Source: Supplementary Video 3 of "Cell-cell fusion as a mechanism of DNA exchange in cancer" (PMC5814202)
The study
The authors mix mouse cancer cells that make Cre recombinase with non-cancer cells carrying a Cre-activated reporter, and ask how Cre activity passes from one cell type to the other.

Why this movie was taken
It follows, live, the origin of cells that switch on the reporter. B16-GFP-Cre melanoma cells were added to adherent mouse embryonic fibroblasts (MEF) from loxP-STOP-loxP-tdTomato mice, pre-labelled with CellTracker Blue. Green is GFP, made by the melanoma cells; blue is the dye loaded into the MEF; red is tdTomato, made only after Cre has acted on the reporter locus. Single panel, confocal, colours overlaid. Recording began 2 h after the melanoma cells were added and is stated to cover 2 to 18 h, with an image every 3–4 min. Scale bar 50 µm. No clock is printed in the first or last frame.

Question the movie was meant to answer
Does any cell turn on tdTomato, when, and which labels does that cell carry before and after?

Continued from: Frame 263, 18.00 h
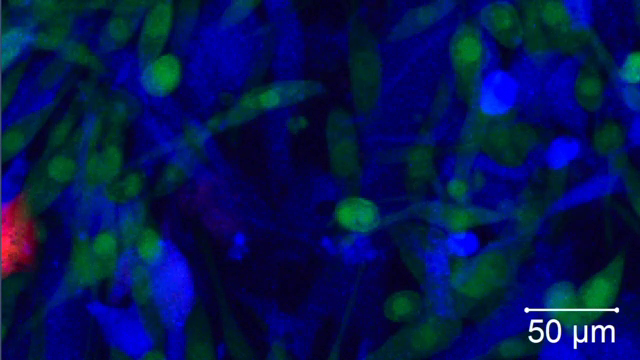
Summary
Melanoma cells supply Cre and GFP. MEF carry CellTracker Blue and a tdTomato gene that stays silent until Cre removes its STOP. Times are the labelled ones; this movie best matches Video 4 (18 to 40 h, a dying reporter-positive cell), so the labelled 2.00 h may really be about 18 h. Both cell types crawl, overlap and exchange contacts, and a probable MEF division occurs at 3.2–4.8 h. One large spread cell already has GFP and a faint dye-bearing disc at the start, without tdTomato. Reporter creeps above background from about 4.4–4.8 h, is clear by 6–7 h, and its total rises steadily until 13.4 h, as expected of a stable protein made after recombination. GFP-richer and dye-richer nucleus-like areas persist side by side, suggesting a fused cell. At 13.48 h it blebs while retaining its reporter; it contracts at 13.54 h, rounds, swells at 14.40 h and has lysed by 14.82 h. MEF then spread into the vacated space. A second, brighter tdTomato cell enters at the left edge from about 13.85 h and remains at 18.00 h.

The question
The movie answers partly. One followed cell turns on tdTomato: GFP and dye come first, weak reporter appears before 5 h, it is clear by 7 h, and all three labels are present until lysis. GFP and dye before reporter favour fusion over Cre passing alone. However, any joining preceded recording, possibly by many hours, so overlap followed by Cre transfer without fusion cannot be fully excluded. By 18.00 h the cell's faint remnant shows no GFP, so an endpoint image would mislead about its origin. The second tdTomato cell switched on outside the field and shows little GFP, so its route is unknown. One followed cell cannot establish how often each route occurs.

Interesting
1. The reporter-positive cell dies about 9 h after reporter first shows. Blebbing and contraction with reporter retained, then swelling and lysis, suit apoptosis with secondary necrosis, but no death marker is present. Hybrids may be unstable, yet in two companion movies reporter-positive cells kept brightening for hours to the end, so death is not inevitable. Light damage is possible. The death is clear; its cause is unknown. Test: track many tdTomato cells with caspase and membrane-integrity dyes, against unfused neighbours and reduced illumination.

2. The two nucleus-like areas keep different label balances for hours, even inside the rounded sphere, although soluble GFP should mix in shared cytoplasm. Bound dye or different nuclear size might explain this, but so might an engulfed or overlying MEF, which would weaken the fusion reading. The difference is fairly certain, its meaning is not. Test: species- or parent-specific nuclear tags, three-dimensional imaging and GFP photobleaching.

3. GFP over this cell's nucleus is nearly steady from about 3 to 8 h, then falls by roughly a quarter between 8.2 and 9.3 h and stays low, while other melanoma cells keep theirs. The area widens from about 22 to 32 µm over the same period, so flattening is the simplest cause; reduced melanoma gene expression after fusion could add to it. The decline is fairly certain, its cause is not. Test: volumetric GFP measurement and nascent GFP RNA imaging in confirmed hybrids.

